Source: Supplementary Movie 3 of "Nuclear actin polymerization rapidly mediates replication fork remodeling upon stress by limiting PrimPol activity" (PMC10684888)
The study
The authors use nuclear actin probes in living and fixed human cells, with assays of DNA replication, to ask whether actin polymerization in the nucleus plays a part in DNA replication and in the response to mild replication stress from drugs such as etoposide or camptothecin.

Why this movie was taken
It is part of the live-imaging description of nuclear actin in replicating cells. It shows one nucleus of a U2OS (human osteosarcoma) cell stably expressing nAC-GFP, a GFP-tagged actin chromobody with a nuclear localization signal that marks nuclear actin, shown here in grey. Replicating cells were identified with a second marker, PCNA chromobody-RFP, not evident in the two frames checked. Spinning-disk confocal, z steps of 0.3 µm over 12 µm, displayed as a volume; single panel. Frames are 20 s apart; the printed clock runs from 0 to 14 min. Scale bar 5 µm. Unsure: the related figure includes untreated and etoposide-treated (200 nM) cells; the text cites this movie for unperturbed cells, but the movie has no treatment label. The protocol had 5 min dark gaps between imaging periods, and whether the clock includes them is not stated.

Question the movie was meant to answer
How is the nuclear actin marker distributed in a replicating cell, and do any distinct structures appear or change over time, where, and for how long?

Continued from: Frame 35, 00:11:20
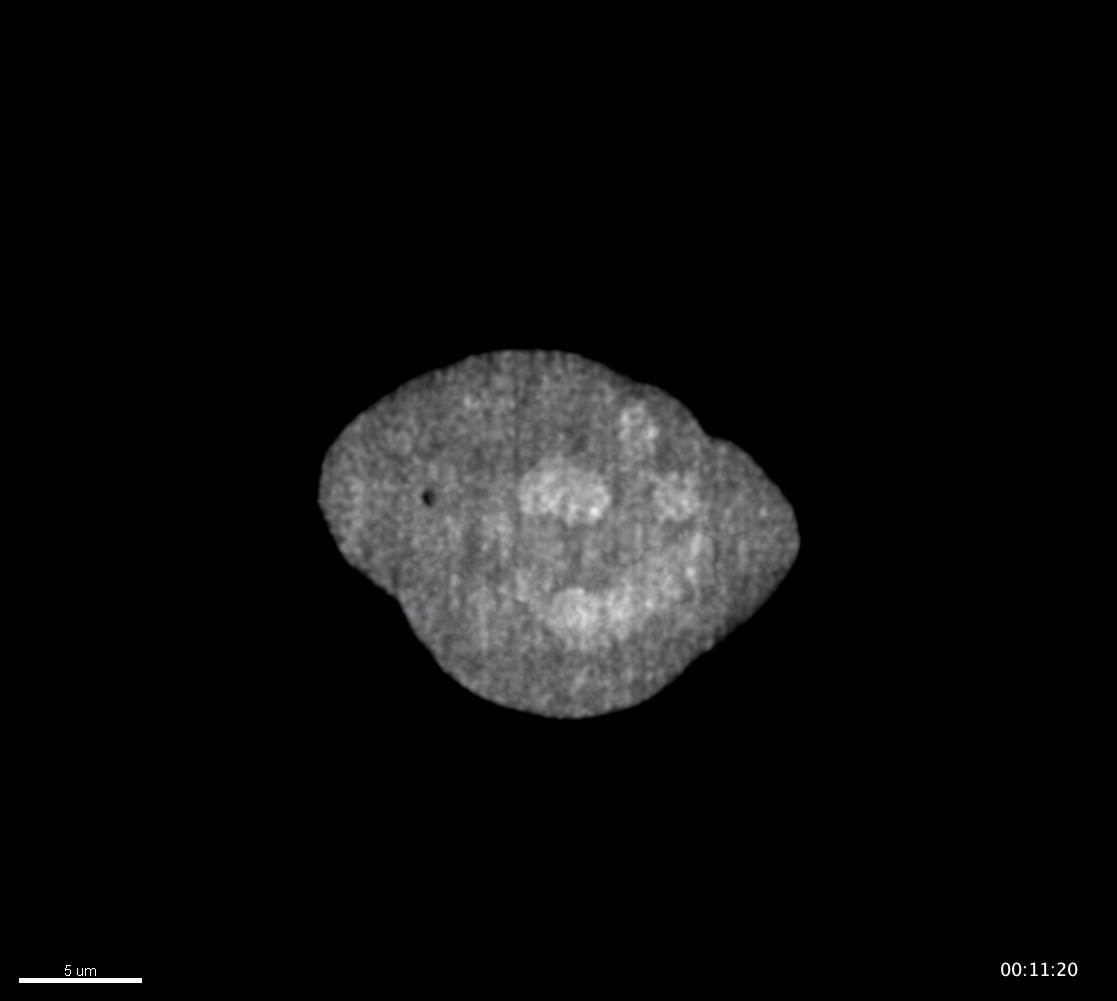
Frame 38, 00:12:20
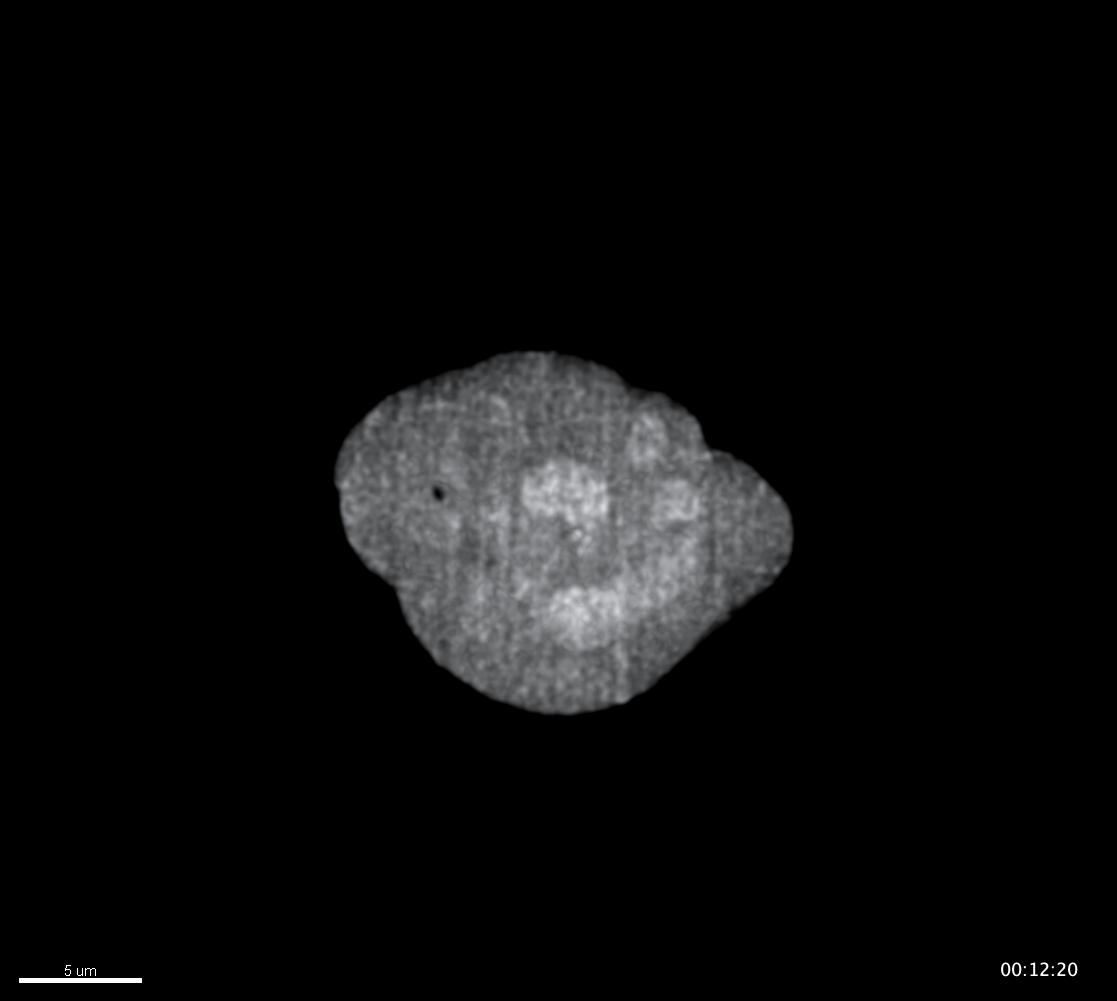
The nucleus stays quiet through 11:40, then restarts actin assembly near the middle nucleolus and spreads it to sites near the border. At 12:00 a tapered spike of nAC-GFP about 1.2 µm long projects from this nucleolus toward the large one; by 12:20 only a small cluster of bright points lies there. This breakup fits a filament fragmenting better than nucleolar material bulging out, although the spike paralleled the striping. By 12:20 a faint thread about 3 µm long crosses the striping near the border above the middle nucleolus, with a short curved streak nearby. Another streak, about 2.5 µm long, links the large nucleolus's side to a bright point at the border, but it mostly parallels the striping.

The envelope becomes more lobed: the notch beside the upper nucleoli deepens by 12:00, before the border threads appear, and a second forms beside it by 12:20. The nucleus also shortens by about 5% between its poles, as cytoplasmic squeezing or rotation might cause. The hole moves inward with its pole, again fitting an invagination.

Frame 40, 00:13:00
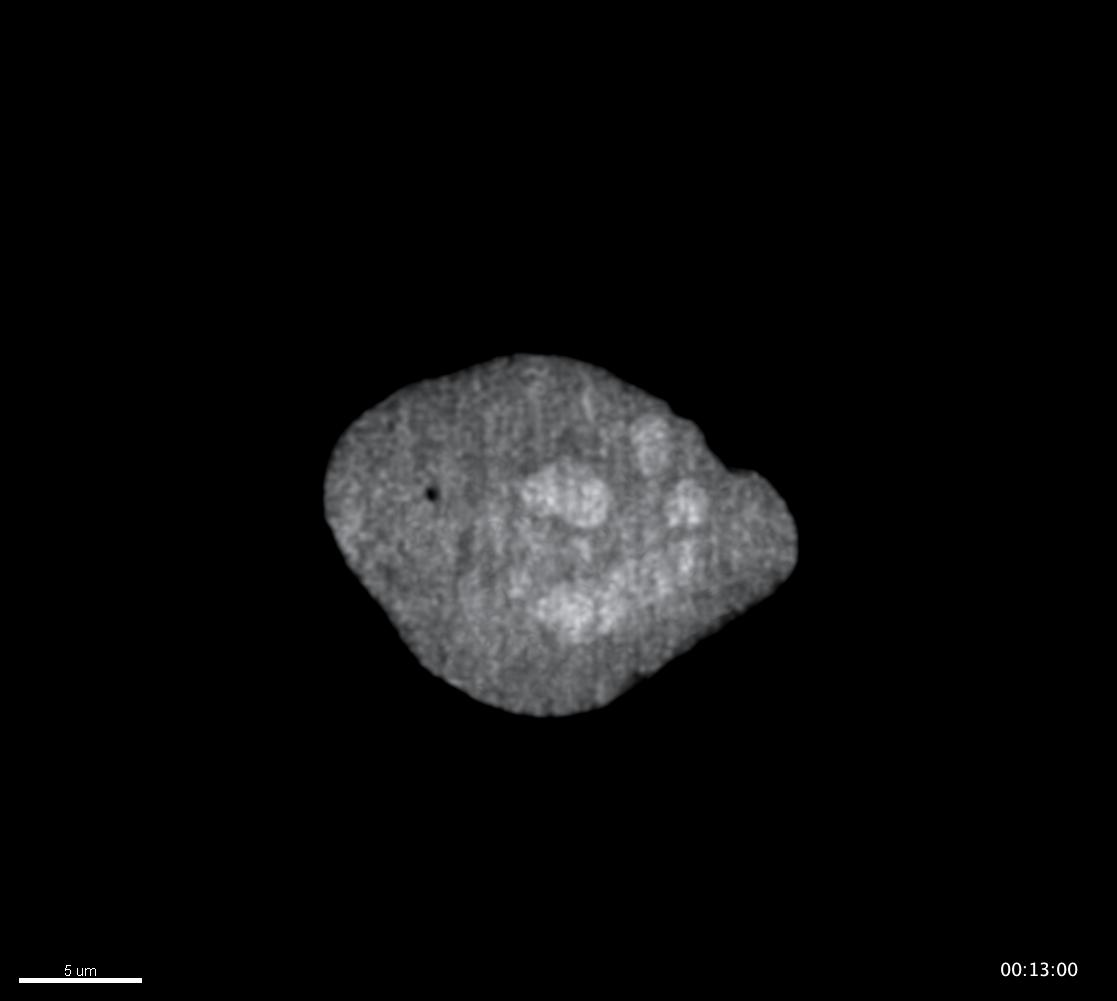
The nucleus swaps one set of actin filaments for another, then clears these too. By 12:40 the thread near the border above the middle nucleolus and the cluster beside that nucleolus are gone, while a new bright thread of nAC-GFP almost 2 µm long lies across the striping, roughly 2 µm inside the border on the infolding side. Its assembly needs only about 35 subunits per second if one end grew, easily within formin range. A bright point remains along the former streak beside the large nucleolus, which makes that streak more credible as a fragmenting filament. Thread and point are lost by 13:00, leaving one faint slanted streak of about 1-1.5 µm near the upper nucleoli.

The infolding is already shallower at 12:40, though the thread does not reach it, and flattens by 13:00. The notches beside the upper nucleoli merge into a broader bend and the nucleus regains most of its length, suggesting elastic recovery as cytoplasmic squeezing eases. The hole persists.

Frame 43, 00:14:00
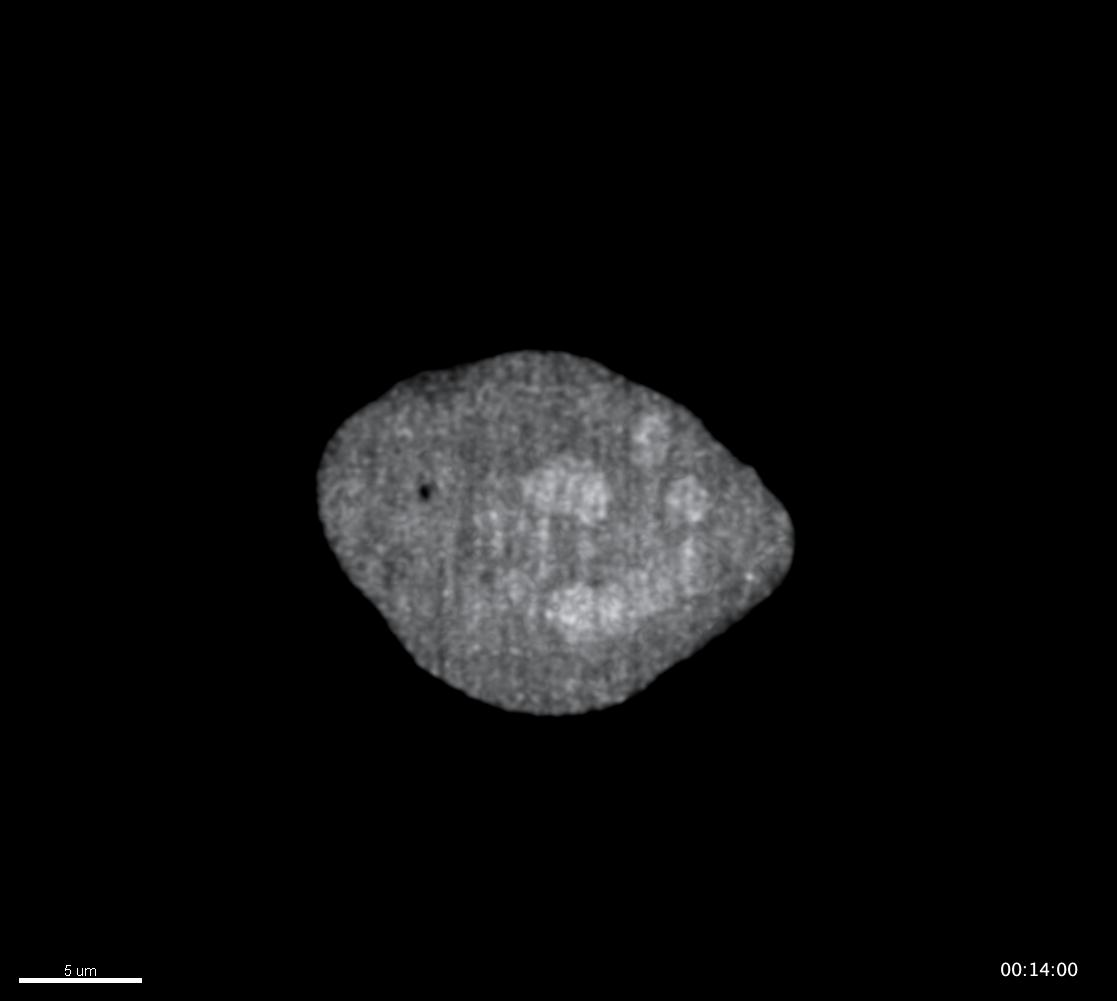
The nucleus ends the movie in a nearly quiet phase, its actin probably mostly unpolymerized again. The faint streak near the upper nucleoli is gone by 13:20, when a short streak of about 1.4 µm lies just inside the border at the opposite pole; it too is gone by 13:40, and no convincing thread follows. By 14:00 there is a bright nAC-GFP point near the pole beside the upper nucleoli, perhaps a small filament cluster. Short lines have also appeared beside the middle nucleolus, but they run with the striping and are weak evidence for filaments.

The envelope keeps flexing without threads: the notch beside the upper nucleoli shallows by 13:20, sharpens at 13:40 and is almost flat by 14:00, as the pole tapers. This again favours cytoplasmic force and an elastic lamina. The hole and main nucleoli keep their places.

Over the whole movie, actin assembled in repeated bouts at scattered sites, most threads lasting no more than about 40 s, against a persistent diffuse pool. That suggests rapid turnover rather than a stable scaffold. This probe mostly detects longer, brighter filaments (PMC11325199), so quiet phases may still hold short ones. Without PCNA visible, no bout can be tied to replication sites, and the chromobody itself may alter filament stability.

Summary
The nucleus keeps most of its actin in a diffuse, probably monomeric pool and draws on it for brief bouts of filament assembly. nAC-GFP is mostly diffuse at 00:00, apart from enriched bodies that are probably nucleoli. Threads appear from 00:20, reach about 7 µm at 01:00, form a connected set at 01:40 and are gone by 02:20. Smaller bouts follow at 03:20, 04:20, 05:20 and 06:20. Another thread of about 7 µm appears at 07:20 and lies in pieces at 07:40. Later bouts peak near 08:40, 10:00, 10:40 and 12:20-12:40, before near-quiet from 13:20 to 14:00.

Most threads last no more than about 40 s, so assembly and removal are both fast. Even 7 µm in 20 s needs only about 130 subunits per second, below the roughly 500 that bare ends reach with profilin-actin in vitro (PMC6867828), so one growing end or several could do it. Cofilin-like severing could explain the fragmentation, with end-stripping by cyclase-associated protein and cofilin as another route (PMC6876572); none is tested here. Some losses may instead be movement out of the visible layer, because the smallest nucleolus also fades and returns in place. Meanwhile, the envelope repeatedly folds by up to about 0.7 µm and relaxes, often without visible threads, so cytoplasmic forces probably shape it.

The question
The movie answers the question partly. The marker is mainly diffuse, with stronger signal in probable nucleoli. Distinct thread-like structures, about 1-7 µm long, come and go beside nucleoli, in open nucleoplasm and at the border. The clearest frames are 00:20, 01:00, 01:40, 07:20, 10:00 and 10:40; 02:40 and 06:00 show quiet phases. Lifetimes are mostly 20-40 s, but 20 s sampling makes them approximate. At 00:00-00:20, 04:20-04:40 and 09:00-09:20 the whole nucleus changes at once, so focus shifts or uncounted dark gaps probably lie there and events across them cannot be timed. Vertical striping makes short streaks uncertain, and this probe mostly detects longer, brighter filaments (PMC11325199). Without visible PCNA, the movie cannot show that the cell is replicating or that threads meet replication sites. Without a treatment label or comparison, it cannot show what drives them.

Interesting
First, threads at separate sites sometimes disappear together, as between 01:40 and 02:20, within an otherwise steady stretch. A nucleus-wide swing in cofilin activity or monomer supply could do this. My confidence is low, because chance and small focus changes look similar, and at 09:00 new streaks formed as others were lost. Faster volumetric imaging with a fixed nuclear reference, then cofilin depletion, would test it.

Second, a dark spot present at 00:00 stays near the same place to 14:00, outlasting the threads that reach it, and alternates between a slit and a round hole of up to about 0.7 µm. It could be an envelope invagination, which would bring cytoplasm and pores deep into the nucleus. My confidence is moderate to low, since its size changes with the visible layer; a lamin and membrane label, or correlative electron microscopy, would separate it from a rendering gap.

Third, the chromobody sometimes resolves rings and bands within nucleoli, clearest at 10:40. It may mark particular subcompartments, or actin within them. In the paper's ionophore-treated nucleus (Supplementary Movie 1), nucleolus-like bodies are likewise bright before treatment, but rounded regions are dark while a filament mesh holds the probe. That suggests the nucleolar probe can be released, although that nucleus also contracts. I am fairly sure of the pattern but not its cause. An NLS-GFP control, a nucleolar marker and a non-polymerizing actin mutant would help separate probe accumulation from actin.

